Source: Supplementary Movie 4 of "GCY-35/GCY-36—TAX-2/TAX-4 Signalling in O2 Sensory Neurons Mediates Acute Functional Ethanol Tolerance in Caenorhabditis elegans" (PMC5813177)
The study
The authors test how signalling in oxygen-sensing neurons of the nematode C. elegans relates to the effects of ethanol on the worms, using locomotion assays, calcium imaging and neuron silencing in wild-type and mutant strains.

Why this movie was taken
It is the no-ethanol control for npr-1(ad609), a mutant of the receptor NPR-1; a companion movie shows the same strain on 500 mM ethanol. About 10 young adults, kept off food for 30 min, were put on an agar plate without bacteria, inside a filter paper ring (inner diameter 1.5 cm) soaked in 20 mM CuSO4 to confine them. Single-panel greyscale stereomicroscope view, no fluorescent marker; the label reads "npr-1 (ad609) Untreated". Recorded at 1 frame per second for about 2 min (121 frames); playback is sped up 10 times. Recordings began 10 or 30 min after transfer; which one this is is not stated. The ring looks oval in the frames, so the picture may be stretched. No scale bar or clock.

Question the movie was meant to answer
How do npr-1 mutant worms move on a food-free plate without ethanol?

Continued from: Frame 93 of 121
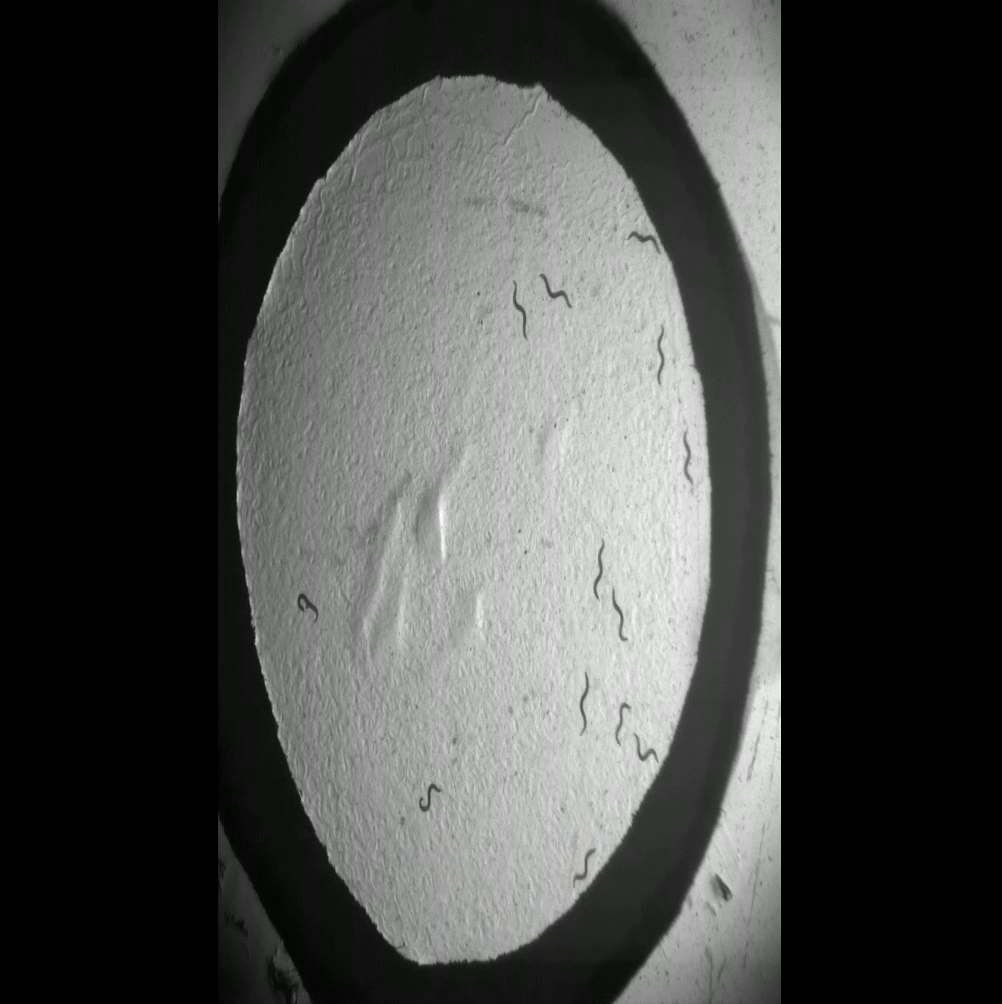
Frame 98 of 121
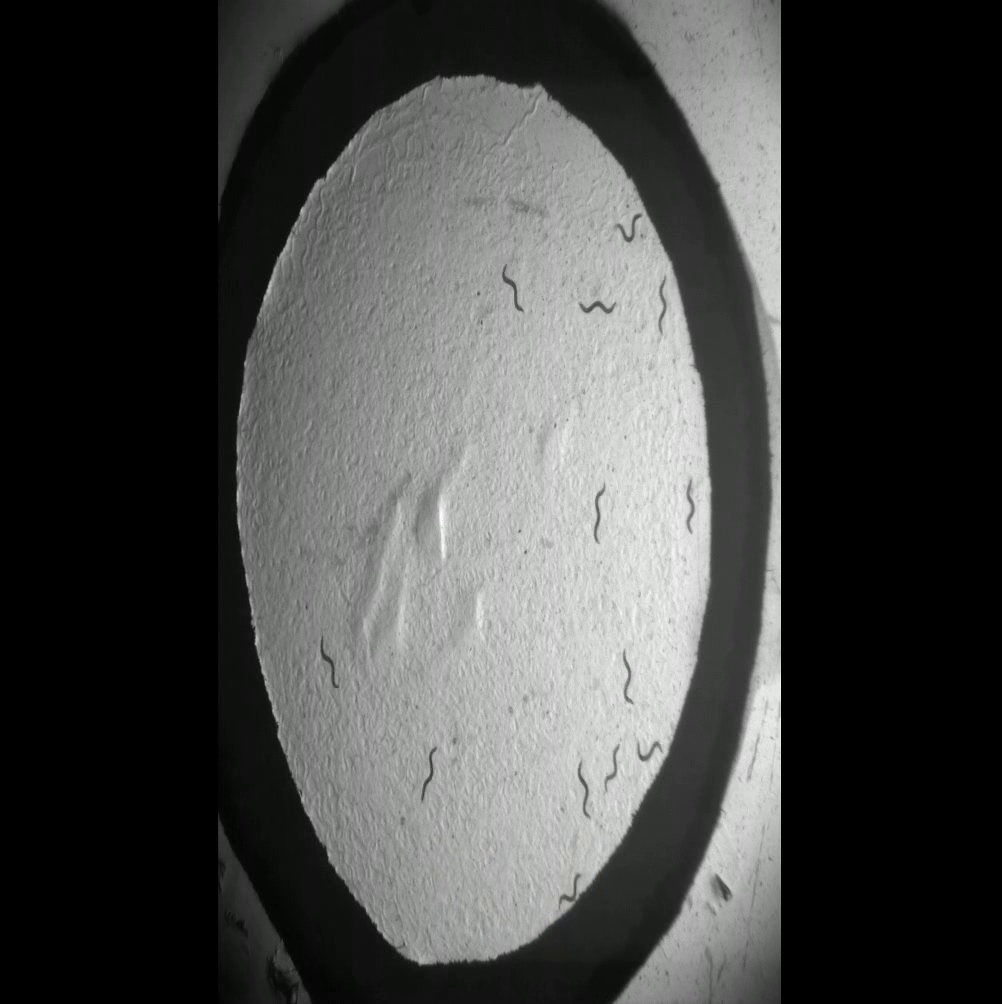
Two mutants complete deep turns and go straight back to running, so their brief slowing reflects reorientation rather than weak motor drive. The worm coiled near the flank opens within about a second and crawls along that flank at about 0.24 mm/s or faster. The worm that had just backed near the lower end tightens into a hairpin, then its body follows through the bend and it runs inward at about 0.2 mm/s. Both turns came at the end of a reversal that began while heading for the copper, so they complete escapes even though neither worm is near the paper now. In the upper arena, a third worm slides back about 0.1 mm, probably a brief reversal with no deep turn, as expected if only longer reversals usually lead into one.

Near the paper, one worm repeatedly redirects its rim-side end while barely advancing, as if copper avoidance and forward drive were competing. Its neighbours pass without gathering. Uninterrupted open runs span about 0.2–0.3 mm/s and rim-followers 0.13–0.18, with no clear decline. An apparent shared halt is a repeated frame.

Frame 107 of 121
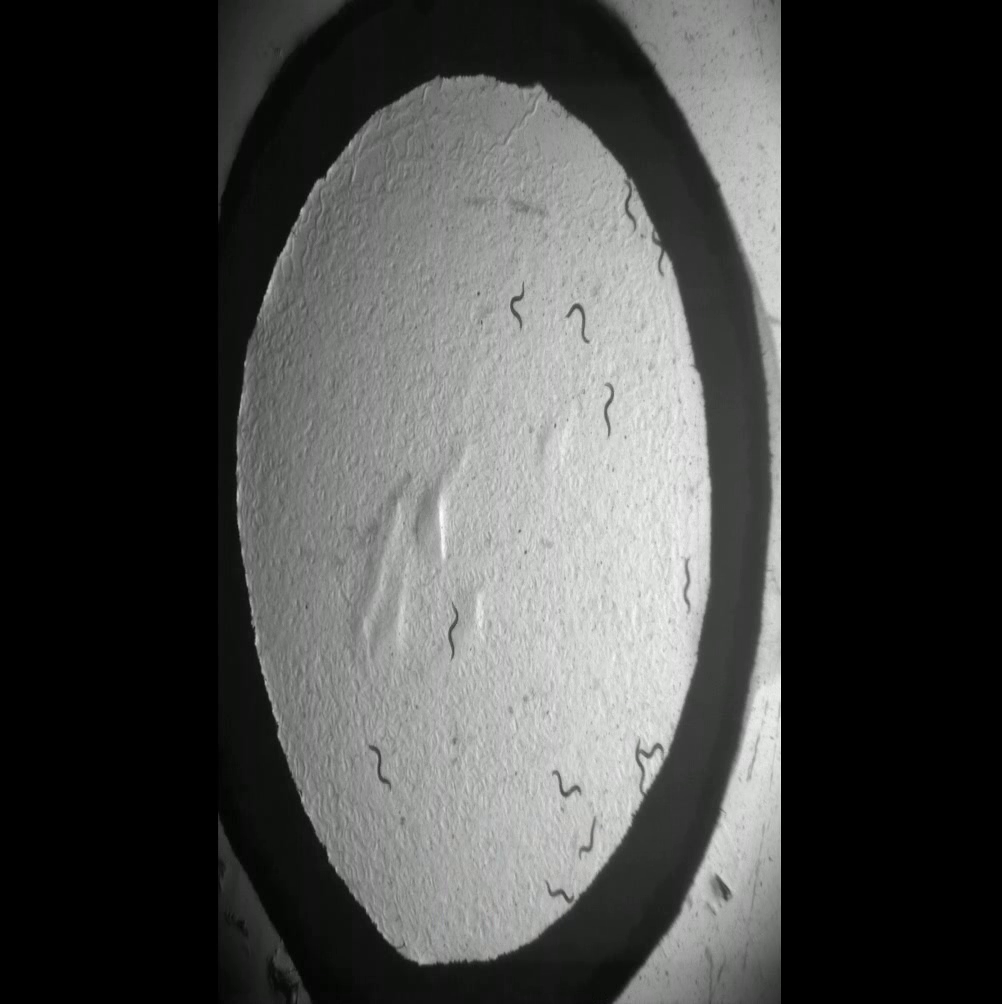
Several mutants now switch from running to backing, two of them in the open without touching anything. In the upper arena, neighbouring worms several millimetres apart both slide back along their tracks from about frame 101, by roughly 1 mm each, then bend deeply. These are the clearest open-field reversals so far; AVA-type command neurons probably drive them. The near-coincidence may be chance or a weak shared cue, since worms elsewhere keep running.

Nearer the other end, two worms converge, overlap for about four seconds and part. One continues onward, while the other apparently backs out in a hooked posture, so contact may have triggered a reversal, though the overlap leaves their identities uncertain.

The worm redirecting its end at the paper still makes no net progress, and a neighbour has slid across it; whether they part is still to come. Another rim worm shifts back and forth. Uninterrupted open runs hold 0.20–0.28 mm/s and one rim-follower 0.15, so forward drive persists between reorientations.

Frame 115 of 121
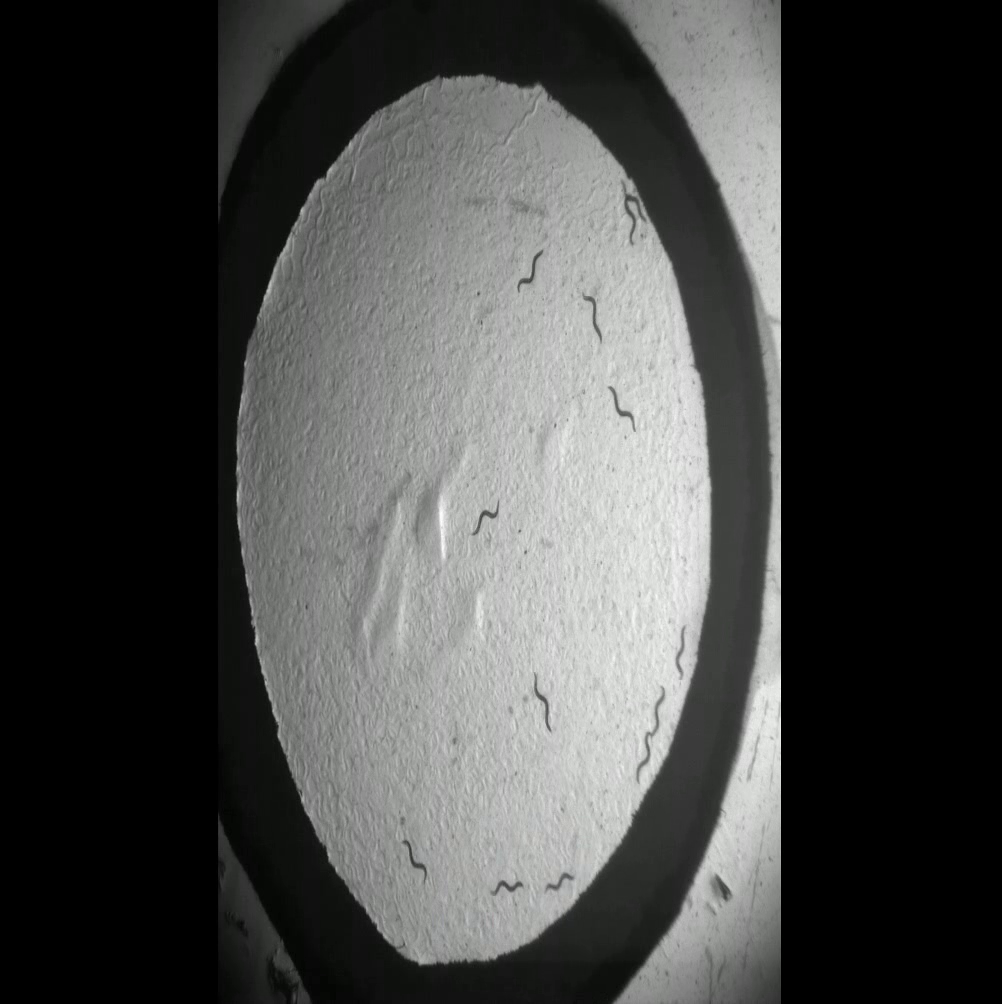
The mutants finish the recent reorientations and return to runs, so backing was a brief state, not a loss of drive. The hooked worm that had apparently backed out of a contact folds into a U, opens within about two seconds and runs inward at about 0.28 mm/s; the shift from reversal to deep turn to forward drive is probably made by command interneurons. Of the two upper worms that reversed, one meets a neighbour and they appear to slide past each other within three seconds. The other runs about 1 mm on its new heading, then begins to slide back along its track, a second reversal within about ten seconds, with no neighbour touching it.

At the copper, the stalled worm and its neighbour untangle, then line up end to end along the rim, both moving the same way. Along the upper rim another pair meets and is still overlapping after about four seconds, too brief to call clumping. A worm that had shifted back and forth now heads inward at about 0.2 mm/s. Open runs hold 0.23–0.28 mm/s and rim-followers about 0.14, as before.

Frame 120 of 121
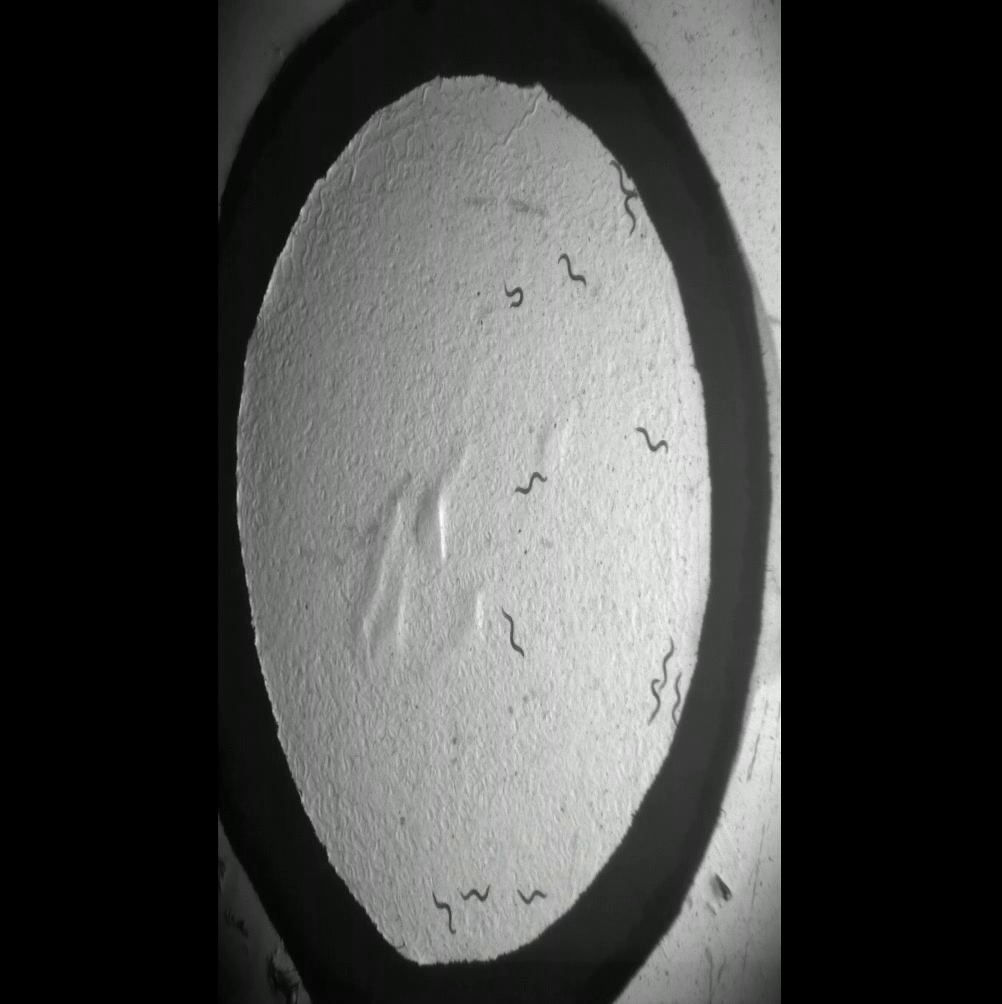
At the end of the control, the mutants still move vigorously. Most open-arena runs cover 0.2–0.3 mm/s, so forward drive to the body muscles has lasted about 110 seconds with no visible decline. The upper worm that had begun sliding back keeps backing, about 1.1 mm in all, then its head end folds into a tight hook. It is clear of neighbours and copper, so an internally timed reversal is plausible. The shared halt partway through is a repeated frame.

Along the lower flank, the rear worm of the end-to-end pair catches up and overlaps the leader, while a third passes between them and the paper in the opposite direction. The upper-rim pair shifts but still touches after about nine seconds, so whether they part remains unresolved. Near the far end, two worms converge without touching.

Overall, untreated npr-1 mutants alternate sustained runs with brief reversals and turns and form no large clump. Without a wild-type comparison, this movie cannot assign that behaviour to lost NPR-1 function, but it gives the baseline for ethanol.

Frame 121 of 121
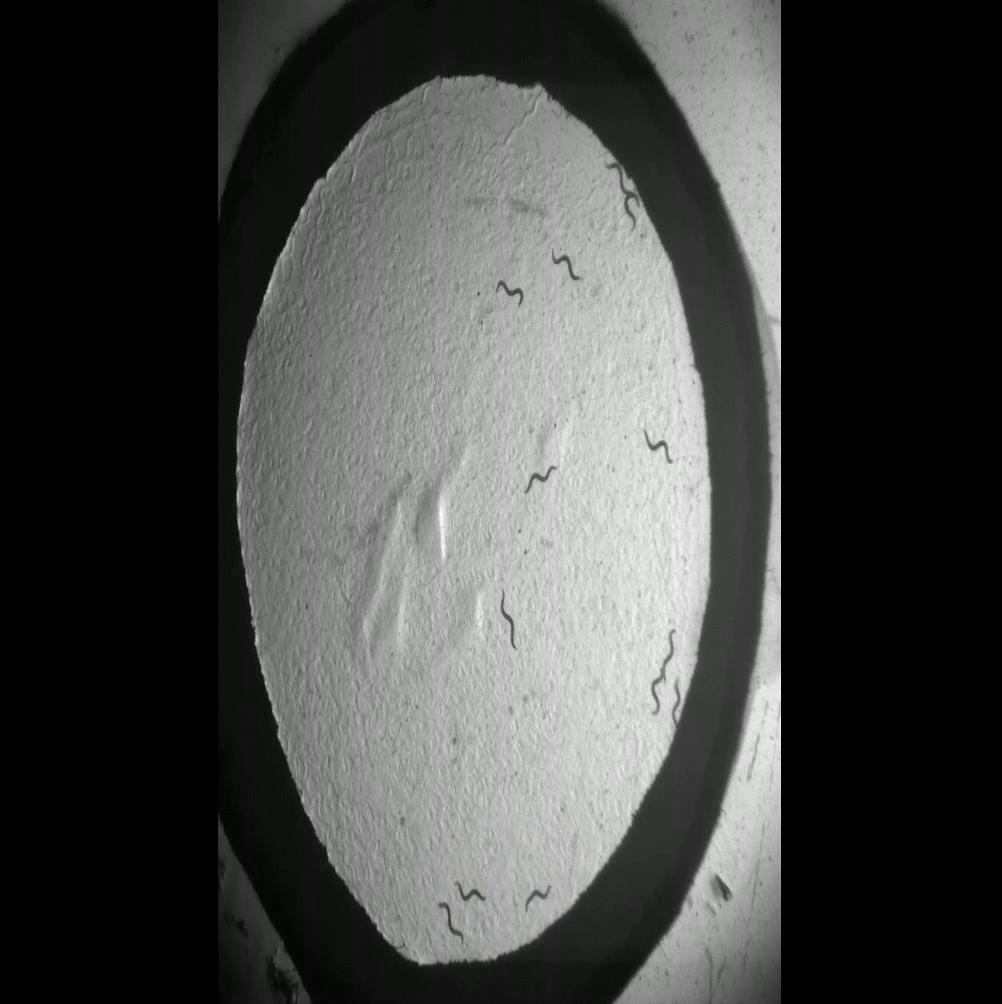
The mutants end the control still crawling: over this last second, clear open-arena runs cover about 0.2–0.3 mm/s with normal S-shaped bends. The upper worm's hook loosens almost at once. Its tail moves on outward by about 0.2 mm while the hooked head trails, so it is still sliding backward, and the fold may be a deep bend within a reversal rather than a completed turn; the movie stops before showing which.

Along the lower flank, the overlapping pair advances together at about 0.2 mm/s, while the third worm slips on along the paper in the opposite direction. This looks like traffic channelled by the copper boundary. The upper-rim pair shifts but stays in contact, at about ten seconds the most persistent recent contact, and its outcome remains unknown. Near the far end, the two converging worms pass without touching. All 13 or so worms remain dispersed, with no sign of motor failure.

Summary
Each worm crawls by passing alternating dorsal and ventral muscle bends along its body. Command interneurons probably switch it between forward runs, backing and turns, while sensory neurons bias those switches. Over about 110 s of recording, some 13 npr-1 mutants mostly made runs at 0.2–0.3 mm/s, with no visible decline or limp posture.

Runs were broken by a repeated sequence: the worm backed along its own track by 0.5–2.6 mm, folded deeply, then ran off on a new heading. Two such sequences began at about frame 34 and were complete by frame 43. In others a worm touched the paper (frames 54–66 and 83–96), or stalled short of it (76–86), before backing, coiling and crawling inward. Two worms in the open backed about 1 mm from roughly frame 101.

Rim-followers were slower, often 0.13–0.18 mm/s. Most contacts ended as worms slid past each other, including a three-worm contact that ended by frame 92. One rim pair was still touching at the end.

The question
Off food and without ethanol, npr-1 mutants crawl fast and persistently, with normal S-shaped bends, intermittent reversals with deep turns, and no large clump. The movie answers this clearly at a descriptive level. Sustained runs show in frames 11–27, 68–72 and 116–121, reorientations in frames 33–43, 49–66, 77–97 and 101–115, and dispersal in frames 11, 49, 68, 93 and 121.

It is only partial as a measurement: one short recording, an inferred scale, head ends identified only from the direction of travel, and one image per second with some repeated frames. Companion recordings measured the same way, one plate each, gave a median open-arena speed of about 0.21 mm/s for untreated wild type against 0.24 here, and about 0.07 for npr-1 on ethanol. The difference from wild type is too small to credit to lost NPR-1 function from single plates; the slowing on ethanol is large but still needs replicates.

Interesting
First, deep turns here follow backing. In the dozen or so that can be followed, a visible reversal came first, including coils that formed alone and well inside the rim (frames 54, 64, 92, 94). I am fairly sure of this. It fits the known coupling of long reversals to omega turns (PMC3614513). Imaging AVA, RIM and RIV together would show whether npr-1 loss alters the coupling.

Second, about eight of these reversals began as a worm headed for the paper and was within about 1.7 mm of it, often without touching it. Copper that has spread into the agar may be sensed through ASH, but worms spend much of their time near the rim, so some could be chance. Rings soaked in water, and ASH-defective npr-1 mutants, would test this.

Third, rim-followers are slower. Copper sensing may reduce forward drive, or the paper may impede the body. I am fairly sure of the slowing, not the mechanism: one slow worm kept about 0.15 mm/s even 1.5 mm from the paper, so part of it may belong to individuals, while worms backing off the rim reached 0.3 mm/s. The same water-ring control would help separate these.

